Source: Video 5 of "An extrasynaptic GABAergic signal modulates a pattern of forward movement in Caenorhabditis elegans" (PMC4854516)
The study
The authors image, ablate and manipulate two groups of head motor neurons, the GABAergic RME and the cholinergic SMD, and test what they do in the dorsal-ventral head bending of the worm, and whether and how they act on each other.

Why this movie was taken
To record both groups at once in the same animal. A transgenic worm expresses the calcium sensor GCaMP3 (brighter when calcium rises) in a few neurons, including RMED/V and SMDD/V (promoters unc-25 and glr-1). Calcium imaging was done in a microfluidic device that lets the head bend; neurons on different focal planes were imaged as stacks on a spinning disk confocal and combined by software. Single panel; colours appear to code intensity from blue (low) to dark red (high), though no colour scale is given. White circles labelled RMED and SMDD mark these neurons; other bright structures are unlabelled. Dorsal is right, anterior towards the lower right corner. No clock or scale bar; the frame interval of this movie is not stated.

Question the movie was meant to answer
How do the GCaMP3 signals in RMED and SMDD behave over time, relative to each other and to head bending?

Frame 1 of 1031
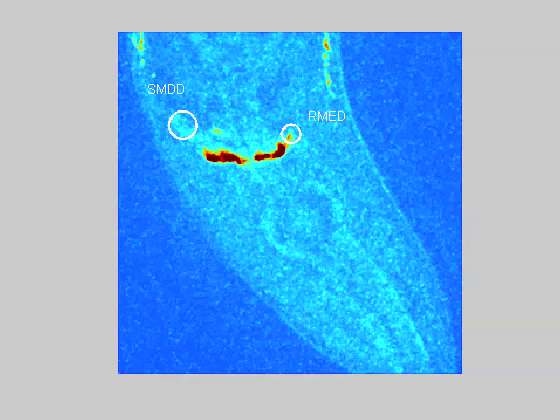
This worm's head houses a small motor circuit for dorsal-ventral bending. RMED is a GABAergic motor neuron with a dorsal cell body. SMDD is cholinergic; its cell body lies ventrally, and anatomical work shows that its process runs through the nerve ring to excite dorsal head muscle. RMED, by contrast, is known to synapse mainly onto ventral muscle, so GABA from it could relax the side opposite a dorsal bend. Calcium entering a depolarised neuron brightens GCaMP3, so recording both cells in one moving head tests whether their activity rises together, alternates or follows the bend.

The head is already bent dorsally, with its dorsal edge concave and its nose swung to that side. RMED carries a small, modest signal at the edge of its circle, whereas the SMDD soma is barely above the surrounding tissue, so SMDD calcium is probably low, although one frame gives no baseline for either cell. The intense band between them is probably the nerve ring, where processes of several expressing neurons bundle; it looks saturated and cannot be assigned to one cell. The beaded lines farther back, along both edges, are probably GABAergic processes in the dorsal and ventral nerve cords.

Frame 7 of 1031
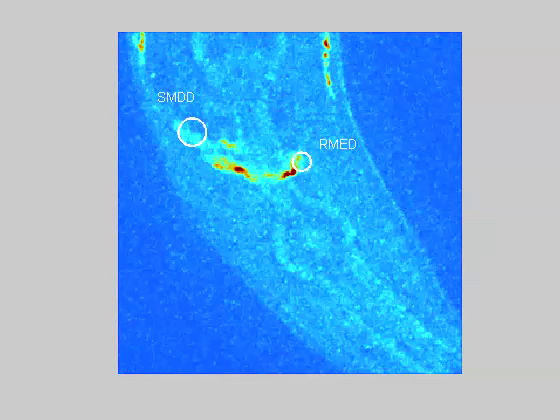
The worm swings its nose farther dorsally while the head tissue also slides forward: the pharynx and both marked neurons shift dorsally and anteriorly, and the dorsal edge bends more sharply. Dorsal head muscle is presumably contracting, although forward body movement could contribute. The RMED side of the nerve ring advances more than the SMDD side, so the ring tilts as the head deforms.

The nerve ring loses much of its GCaMP3 signal, first in its middle and dorsal portions, then ventrally, leaving short intense patches joined by a thin, weaker strand. Calcium may be falling in these processes, but beads in the dorsal cord brighten and pharyngeal outlines sharpen, so a focal shift is a strong alternative and general bleaching is unlikely. RMED keeps a modest signal at its circle's edge, and SMDD gains at most a faint glow. Neither soma yet shows a clear transient accompanying this deeper dorsal bend.

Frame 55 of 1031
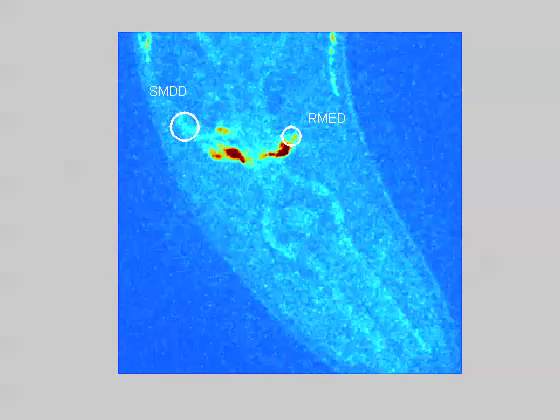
The worm deepens and briefly holds its dorsal bend, then begins to release it. RMED and the dorsal part of the nerve ring slide farther forward, pause, and retreat quickly late in the interval, farther than SMDD, so the ring's tilt largely reverses as the nose swings partly back. Dorsal head muscle is probably relaxing, although backward body movement could add to the shift.

During the hold, the RMED soma shows slightly more GCaMP3 signal, then loses some as the bend relaxes. That would fit activity tied to dorsal bending, but the change is small and the adjoining ring overlaps its circle. SMDD stays faint, with a weak process visible toward the ring, so its soma shows no clear transient.

The ring brightens strongly at both ends only during the late retreat, as beads in both cords dim. This mirrors the earlier change and again favours a focal shift, although calcium could also be rising in unidentified ring processes.

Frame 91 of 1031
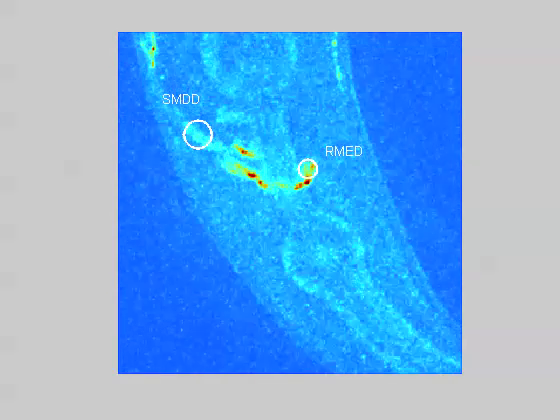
The worm bends its head dorsally again: after a short pause, RMED and the dorsal side of the nerve ring slide forward quickly, much farther than SMDD, the ring tilts, and the dorsal edge becomes more concave. The posture is then held with only slight drift, presumably because dorsal head muscle stays contracted.

During the swing and hold, the RMED soma gains GCaMP3 signal and fills more of its circle, while the neighbouring ring dims. Light spilling over from the ring therefore cannot easily explain the gain, which strengthens the case that RMED calcium rises with dorsal bending. SMDD also becomes slightly clearer, with its process visible toward the ring, but its change is close to the noise.

The ring loses its saturated patches during the swing, as in the first dorsal bend, and a separate ventral strand sharpens. This repeat suggests that bending tilts the ring through the focal plane, which could also contribute to the somatic gains.

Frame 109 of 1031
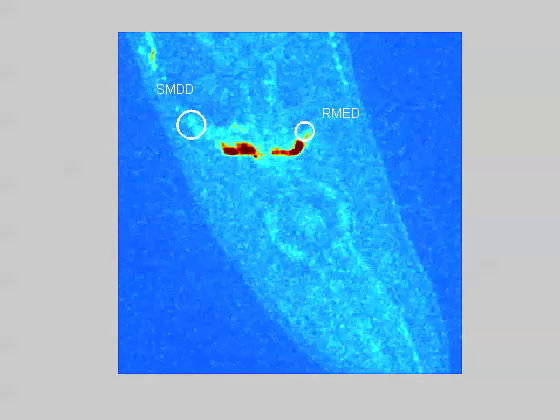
The worm releases its dorsal bend: the nose swings back ventrally and the dorsal edge straightens in two steps, with a brief pause between them. RMED retreats much farther than SMDD, so the nerve ring loses its tilt and ends nearly square across the head. Dorsal head muscle is presumably relaxing, perhaps with some ventral contraction, although the head still points slightly dorsally.

The RMED soma keeps its GCaMP3 signal through most of the first swing, then dims during the pause and ends with only a small spot at its circle's edge. This second rise and fall with a dorsal bend strengthens the link between RMED calcium and bending, though a focal shift or an off-centre circle could exaggerate the loss. SMDD stays faint, without a clear transient.

The ring does the opposite, brightening to saturation on both sides as the separate ventral strand fades and cord beads dim. That again fits the ring rotating into focus, though rising calcium in its unidentified processes remains possible.

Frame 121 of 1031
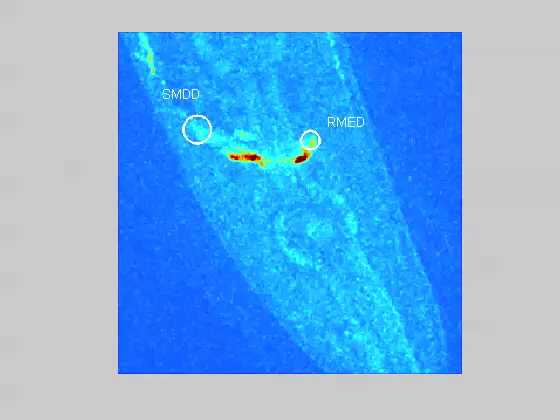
The worm pauses in its nearly straight posture, then its neck slides forward without a new dorsal bend. Both neurons barely move for most of the interval; late on, RMED and SMDD slide forward and dorsally together with the pharynx, RMED slightly farther, so the nerve ring starts to tilt again. The nose does not swing dorsally and the dorsal edge stays about straight, so forward body movement explains this shift better than dorsal muscle contraction.

During the pause, RMED keeps its small spot of GCaMP3 signal; with the movement, that signal extends farther through its circle. Because no dorsal bend accompanies this small gain, it may owe more to movement or focus than to calcium. SMDD and its process toward the ring become slightly clearer, without a definite transient.

The ring thins a little during the pause and dims sharply once the tissue moves, while the pharynx sharpens. The abrupt loss again fits a focal shift, but the earlier thinning, with almost no visible movement, leaves room for some falling calcium in its processes.

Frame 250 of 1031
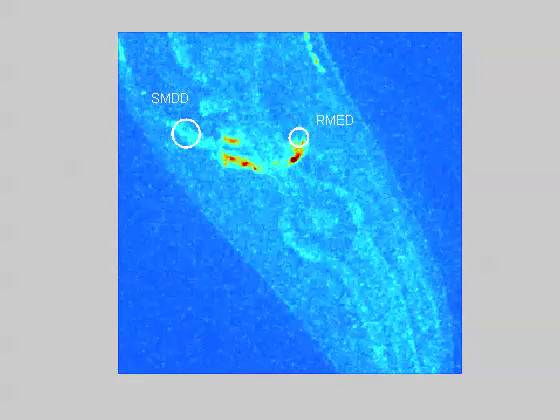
The worm's neck slides forward, pauses and retreats while its head turns from straight to slightly ventral, the dorsal edge already convex during the pause. Most of this curve, about 10-15°, forms early and is then roughly held, so ventral head muscle is presumably shortened, although the neck also turns as it forms. Both neurons make the first forward shift almost together, which fits body movement.

RMED fills more of its circle during the forward pause, shrinks to a spot on retreat, partly recovers, and ends with little signal in the ventrally curved head. Low RMED calcium would fit this posture, but the larger signal came without a dorsal bend and followed the forward position of the tissue, so movement or focus probably contributes. SMDD stays faint.

The ring's ventral portion separates into two strands, briefly merges into one saturated band during the retreat, then separates again. This reversible change favours focus and tilt over sustained calcium change. Dorsal-cord beads brighten at the end; some may belong to RMED's posterior process, since RMED is known to send a neurite along the dorsal cord (PMC5083064).

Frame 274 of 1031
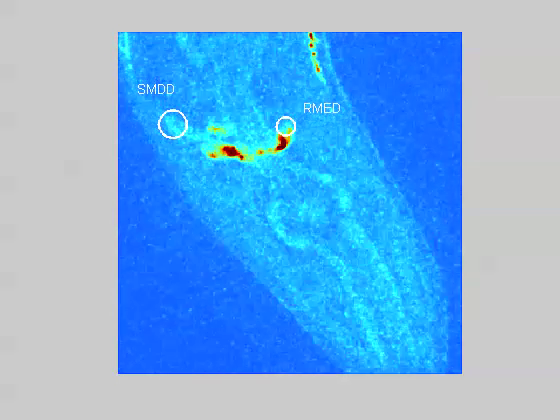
The worm keeps its slight ventral bend, with the dorsal edge still convex, while the neck moves forward a little, pauses, then retreats and settles. RMED and SMDD make the retreat almost together and the nerve ring barely tilts, so backward body movement explains it better than a new bend; ventral head muscle presumably stays shortened.

The RMED soma stays low, with only a rim of signal beside the ring despite the ring's brightening. Low RMED calcium during a sustained ventral bend fits the link to dorsal bending. SMDD remains faint, without a transient.

Dorsal-cord beads brighten strongly, and the ring's main ventral band and dorsal arm become saturated late, as the separate ventral strand dims. Earlier, beads and ring usually changed in opposite directions, so their joint rise weakens a simple tilt explanation. Calcium may be rising in some GABAergic processes, but the retreat could also bring both structures into better focus, and neither can be assigned to RMED.

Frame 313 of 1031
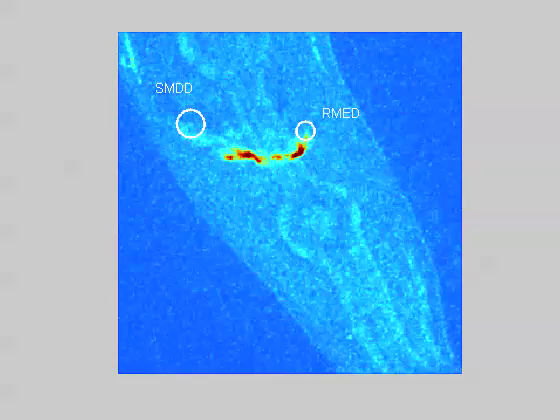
The worm deepens its ventral bend, from about 10° to about 20°, then reverses roughly half of it as the nose swings back dorsally late in the interval. Ventral head muscle presumably shortens further and then relaxes, perhaps with dorsal contraction starting. RMED and SMDD drift dorsally almost together throughout, so sideways body movement adds to the shift.

RMED calcium appears to stay low, with only a spot of GCaMP3 signal where its circle meets the ring and no clear rise as the head straightens. SMDD remains faint; its circle sits slightly off the weak glow of the soma, and its process is just visible toward the ring.

The ring's ventral portion broadens into a saturated band as the ventral bend deepens, while the separate strand disappears, then thins as the head straightens. Calcium in ventral-group processes such as those of RMEV could follow ventral bending, but this is a guess. Dorsal-cord beads fade during the deepening bend, before the ring thins. Their joint brightening earlier was therefore brief, and focus remains a strong alternative.

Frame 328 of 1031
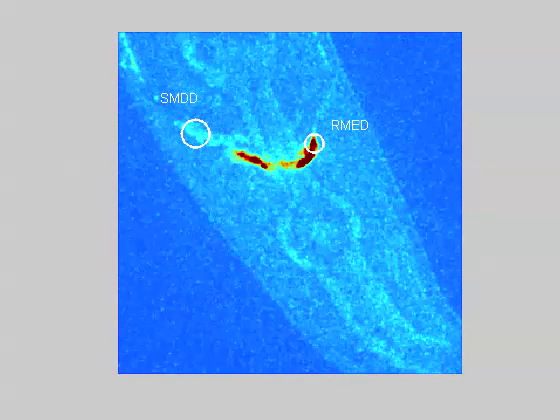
The worm swings its nose dorsally, the dorsal edge losing its convexity, and RMED now shows its strongest calcium rise so far. Dorsal head muscle is presumably contracting. RMED and SMDD move forward nearly together early on, then slow, so whole-body movement contributes to the shift.

GCaMP3 in RMED climbs steadily from a spot at the edge of its circle to a saturated streak continuous with the ring's dorsal arm. Most of this rise comes after the tissue has slowed, which makes a focal shift less likely and strengthens RMED's link to dorsal bending. The dorsal arm brightens first, so calcium may rise in RMED's process before its soma, though other processes share the ring.

SMDD and its process look slightly clearer, but mainly because the circle settles back over the soma early in the swing; the soma itself hardly brightens while RMED saturates. This interval therefore gives no clear sign of a joint rise. The ring brightens here, whereas it dimmed in the first two dorsal bends, so its signal does not follow posture in a fixed way.

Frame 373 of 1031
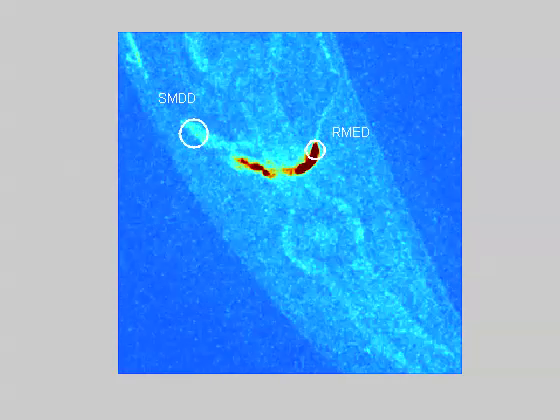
The worm swings its nose ventrally, holds a slight ventral bend, then swings back dorsally, and RMED calcium follows the cycle. GCaMP3 in RMED falls stepwise from a saturated streak to a weak spot as the dorsal edge turns convex, stays low during the hold, then quickly returns to saturation with the dorsal swing. RMED's position shifts only slightly, and SMDD and the ventral ring do not fade in parallel with it. A general focal shift is therefore less likely, and this is the clearest evidence yet that RMED activity tracks dorsal bending.

The ring's dorsal arm thins and thickens with RMED, so much of its signal probably lies in RMED's process. A thin line running back from RMED, clearest at the end, may be its dorsal-cord process. The ventral ring instead dims at first, broadens during the ventral hold, then thins after RMED recovers, which fits the earlier guess about RMEV without proving it.

SMDD stays faint, though it and its process become slightly clearer in the dorsal swing, a weak hint of a joint rise.

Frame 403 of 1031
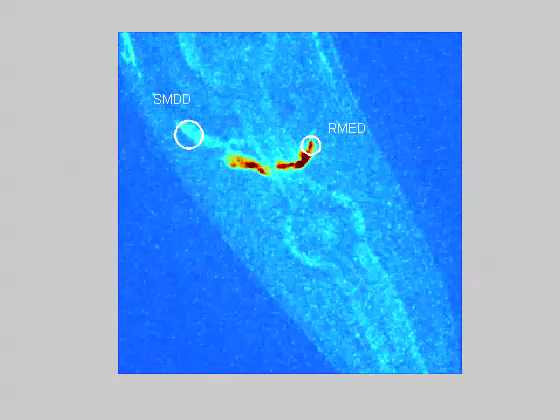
The worm swings its nose ventrally, flicks partly back dorsally, turns ventral again and is swinging dorsally as the interval closes, and RMED calcium follows each step. GCaMP3 in RMED falls from a saturated streak to a weak one, rebounds briefly to an intermediate level with the small dorsal flick, drops to its lowest level at the second ventral turn and then begins to recover. This graded rebound suggests that RMED responds to the size of the bend, not only to large swings. The soma looks saturated early in the first ventral swing, but its overall signal is already falling, so there is no clear lag. The thin line behind RMED vanishes early, so a focal shift may add a little to the loss.

The ring's ventral portion again dims first, then broadens and brightens in the ventral posture, while the dorsal arm thins near RMED. This repeats the last cycle and modestly supports ventral-group activity such as RMEV's, although RMEV is not identified.

SMDD and its process stay faint, with changes close to the noise, so this interval gives little support for a joint change.

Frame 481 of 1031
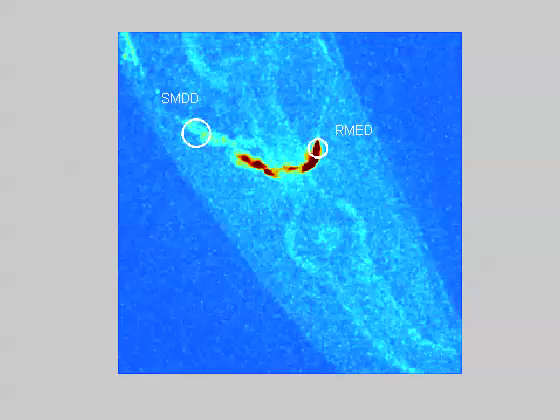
The worm now swings its head back and forth, completing three dorsal swings from the slight ventral bend, and RMED calcium rises with each. RMED saturates in all three dorsal phases and falls to a weak spot in each ventral posture between them. Its signal rises and falls nearly in step with the nose, so activity linked to the bend itself, or to the drive producing it, fits well. The thin line behind RMED reappears at the strongest peaks, supporting its identity as RMED's posterior process, which is known to run along the dorsal cord (PMC5083064). Dorsal swings carry RMED forward more than SMDD, so tilt may exaggerate the amplitude.

SMDD brightens slightly in all three dorsal swings, a little more in the last, when beads along its process are at their clearest, and returns to its faint level in the ventral postures. Three matched rises strengthen the case for a joint rise, though the SMDD change remains small.

The ventral ring is strongest just after the nose is most ventral, stays bright into the next dorsal swing, and is weakest just after the dorsal peak. It therefore roughly alternates with RMED but trails the posture slightly, which fits the RMEV guess without identifying the cell.

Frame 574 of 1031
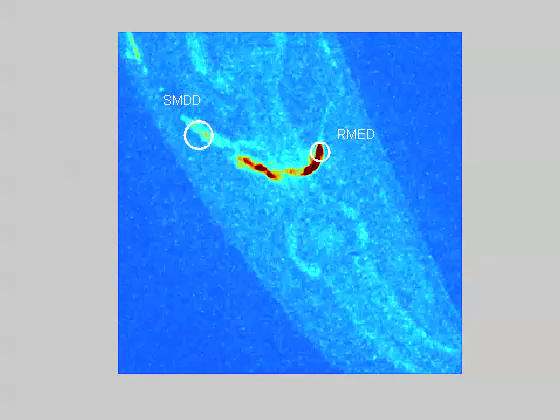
The worm makes two more ventral-to-dorsal head cycles, the first dorsal phase lasting longer than usual, and RMED and SMDD now clearly rise and fall together. RMED falls from saturation to a small spot as the nose first swings ventrally, stays saturated through the long dorsal phase, dims stepwise with the next ventral swing, then recovers with its posterior process visible.

SMDD repeats this pattern at lower intensity but with its strongest signals so far: a bright spot appears on its ring-facing side early in the long dorsal phase, fades and partly returns before the ventral swing, and the whole soma brightens again in the second dorsal phase. It is faint in both ventral postures. The two somata barely shift relative to each other, so tilt alone explains this poorly. Shared input or coupling between them could synchronise their activity, but correlation cannot show which.

The ventral ring dims in the sustained dorsal phase, while both somata are active, and saturates once the nose is ventral. It again trails the posture, so its brightness early in dorsal swings may be leftover signal; alternation with RMED remains consistent with RMEV, though that cell is unidentified.

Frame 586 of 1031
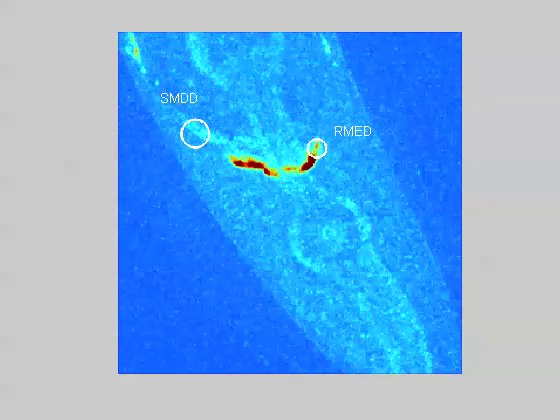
The worm swings its nose ventrally, and RMED and SMDD lose their GCaMP3 signal together. RMED still looks saturated early in the swing, but its overall signal falls in step with the nose and ends as a thin, weak streak; saturation hides the first part of the loss. SMDD's spot fades into a weak glow a little before RMED has dimmed, which may only mean that its weaker signal reaches background sooner. Both somata shift only slightly and nearly together, so tilt again explains the shared fall poorly, and common input or coupling remains plausible.

The ventral ring dims slightly during the first swing, then broadens and saturates while RMED falls and the dorsal arm narrows. These opposite changes within one ring are hard to produce by a general focal shift. They support dorsal and ventral groups alternating with the bend, RMEV probably among the latter, although its soma is not identified.

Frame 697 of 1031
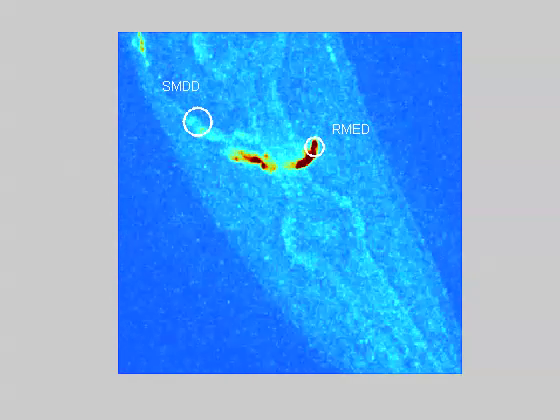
The worm keeps swinging its head, with four dorsal swings separated by slight ventral bends, and RMED calcium follows each cycle. GCaMP3 saturates in RMED whenever the nose is dorsal and shrinks to a thin, weak streak when it is ventral. The soma moves little in most cycles, so the signal tracks the bend rather than focus, and it rises nearly in step with the nose.

SMDD brightens in all four dorsal phases and returns to its faint level between them, but by very different amounts. It is strongest in the third, with a bright spot on its ring-facing side and its process lit toward the ring, and weaker in the others despite an equally saturated RMED. SMDD's activity is therefore in phase with RMED's but varies independently in size. Shared input reaching SMDD with variable strength could explain this, as could some light lost to focus.

The ventral ring usually alternates with RMED, peaking when or soon after the nose is most ventral and fading through the dorsal phase. It stays thick early in the third dorsal swing, as SMDD brightens. It therefore may mix SMDD's process with ventral-group processes such as RMEV's.

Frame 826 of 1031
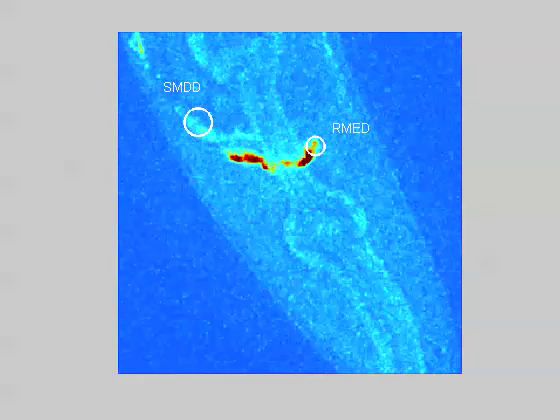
The worm makes four more dorsal swings, two small and two large, each followed by a ventral turn, and RMED calcium follows all of them. RMED rises less in the first and last swings, when the nose turns less far dorsally, and saturates broadly in the two larger swings between them; it falls to a weak spot or thin streak in the ventral postures. RMED's signal thus scales roughly with the bend. The soma barely shifts, so movement or focus is an unlikely cause.

SMDD rises with RMED in all four dorsal phases. The rise is clearest in the second, when a bright spot appears on its ring-facing side, while in the others it is only a slightly clearer glow or small spot, and it is gone in each ventral bend. Partial coupling to RMED, or shared input that drives SMDD less strongly, could explain this.

The ventral ring is strongest when or soon after the nose is most ventral and fades through each dorsal phase. It stays fairly bright in the last, small dorsal swing, perhaps through leftover signal, and probably mixes several processes.

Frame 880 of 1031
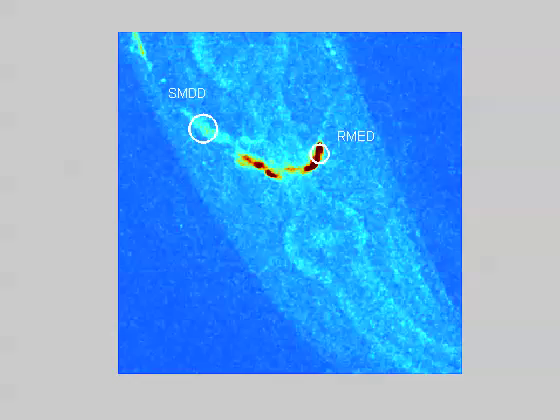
The worm completes two ventral-to-dorsal head swings with a slight ventral bend between them, and RMED calcium rises in both. RMED goes from a weak, thin streak to saturation nearly in step with the nose, and a faint line reappears behind the soma. Any delay is too short to resolve here, so RMED could follow the bend, be driven together with it by upstream motor input, or both; its GABA might then limit the bend, which is a guess.

SMDD gains a small spot in each dorsal phase, brightening at about the same time as RMED, and loses it with the ventral swing between them. Both somata shift only slightly and nearly together, so two matched cycles strengthen the case for shared input or coupling, although SMDD's rises remain weak. In a separate recording of SMD neurons in moving worms, SMDD calcium likewise rose in dorsal head bends (PMC6010301).

The ventral ring is thick in the ventral bends, thins through each dorsal phase, and is weakest after the nose turns back, trailing the posture. That supports ventral-group alternation.

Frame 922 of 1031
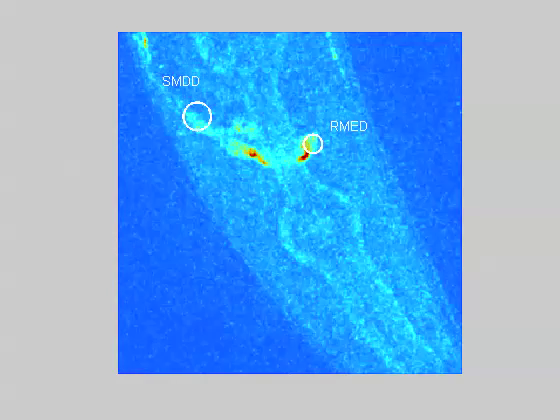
The worm swings its nose ventrally from the dorsal bend, then turns it back about as far dorsally as before, yet RMED calcium falls and does not clearly recover. GCaMP3 in RMED falls with the ventral swing from a saturated to a thin, weak streak. SMDD's small spot fades slightly earlier and its soma stays faint, broadly matching RMED's fall and again favouring shared input or coupling.

The ventral ring broadens and saturates as RMED falls, then thins during the dorsal return, consistent with RMEV-like processes alternating with RMED.

During that return, RMED shifts forward and then retreats farther than SMDD. Its signal spreads into a wider but still weak glow, so posture alone no longer predicts its brightness. However, both ends of the ring finally dim together, pharyngeal outlines sharpen and a second ventral strand appears, as in the first bends, so a focal shift may be hiding some RMED signal.

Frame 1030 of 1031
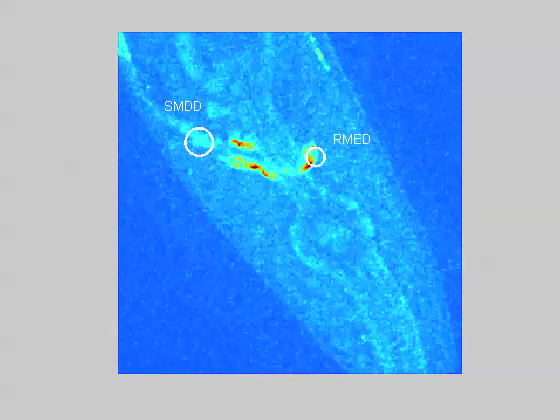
The worm settles by stages into a ventral bend while its neck repeatedly slides forward and back, and neither neuron develops a full transient. The dorsal edge turns convex, presumably with ventral muscle shortening. RMED signal stays partial and no longer follows the bend: GCaMP3 is saturated mainly where its circle meets the ring, flares briefly during one retreat, and never fills the soma as in full dorsal swings. SMDD ends with a slightly clearer, diffuse glow but no ring-facing spot, so this is not a clear rise.

The main ventral band of the ring brightens with most of the larger retreats and dims with each forward slide, so focus and tilt probably explain much of its change, as in the first bends. The separate ventral strand climbs to saturation as the ventral bend develops, then weakens; ventral-group activity could contribute, but the strand is unidentified.

Overall, RMED calcium rises with nearly every dorsal swing during the regular oscillation, and SMDD usually rises with it, more weakly. That correlation suggests shared input or coupling, but cannot show which neuron drives the other.

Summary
The worm bends its head dorsally and ventrally, and RMED calcium follows most of this cycle, with SMDD rising in the same phase. Anatomical work shows SMDD exciting dorsal head muscle and RMED inhibiting mainly ventral muscle. Times are frame numbers, because the frame interval is not stated.

In frames 1–121 the worm makes its deepest dorsal bends while its tissue slides and tilts; RMED's GCaMP3 signal rises only modestly and SMDD stays faint. In frames 121–313 the head is slightly ventral, most so near 301, and RMED is mostly low. Through all these early frames RMED's signal follows the forward position of the tissue at least as well as the bend, so focus may contribute. A dorsal swing at 313–328 brings RMED's first saturating rise. From 360 to about 890 the head oscillates regularly, and RMED rises in all 16 dorsal phases, usually to saturation, and falls in the ventral ones. SMDD brightens in each dorsal phase from about 403. The ventral nerve ring roughly alternates with RMED. After about 900 the neck slides back and forth, the head settles ventrally and neither neuron develops a full transient.

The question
The movie answers this largely, for frames 330–890. RMED's signal rises with dorsal swings and falls with ventral ones, nearly in step with the nose (correlation about 0.9, with no resolvable lag): it is saturated at frame 373 and weak at 586. It rises less in smaller dorsal swings (719, 816). SMDD rises in phase with RMED, within a few frames, best seen at 521, 571, 663 and 747; its rises are weaker and vary much more in size, but each clearly bent dorsal phase from 403 to 880 has one. Other work also found SMDD calcium high in dorsal bends (PMC6010301). Early dorsal bends gave weak signals. RMED saturates and the stack is affected by focus, so relative amplitudes cannot be measured well. Correlation suggests shared input or coupling but cannot show which neuron drives the other, or whether either drives bending.

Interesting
1. The ventral ring peaks around or soon after the nose's most ventral position and fades as RMED saturates (574–586, 880–897). This could be RMEV alternating with RMED. In the study's separate RMED/RMEV recording (Video 4), the RMEV soma brightens in ventral bends and the RMED soma in dorsal ones, but the shared ring bundle brightens in both. I am fairly sure of the alternation but unsure of the cell, since several processes share that region. Cell-specific GCaMP with a calcium-insensitive red marker would test it.

2. SMDD's transients vary several-fold in size while RMED saturates and the bend changes little: large at 521 and 571, small at 449 and 719. Input to SMDD might vary from cycle to cycle, or RMED's saturation might hide matching variation. I am fairly sure of the variation, but focus could contribute. An unsaturated recording with a reference marker would separate these.

3. RMED activity does not follow posture in a fixed way across the whole movie. The deep dorsal bend at 31–41 has little signal and so does the dorsal return at 919, while a shallower or similar bend at 373 saturates RMED. Behavioural state, such as regular oscillation, might set its response. I have low confidence, because focus shifts were large at both times. Ratiometric imaging with measured bend angle and speed would test it.

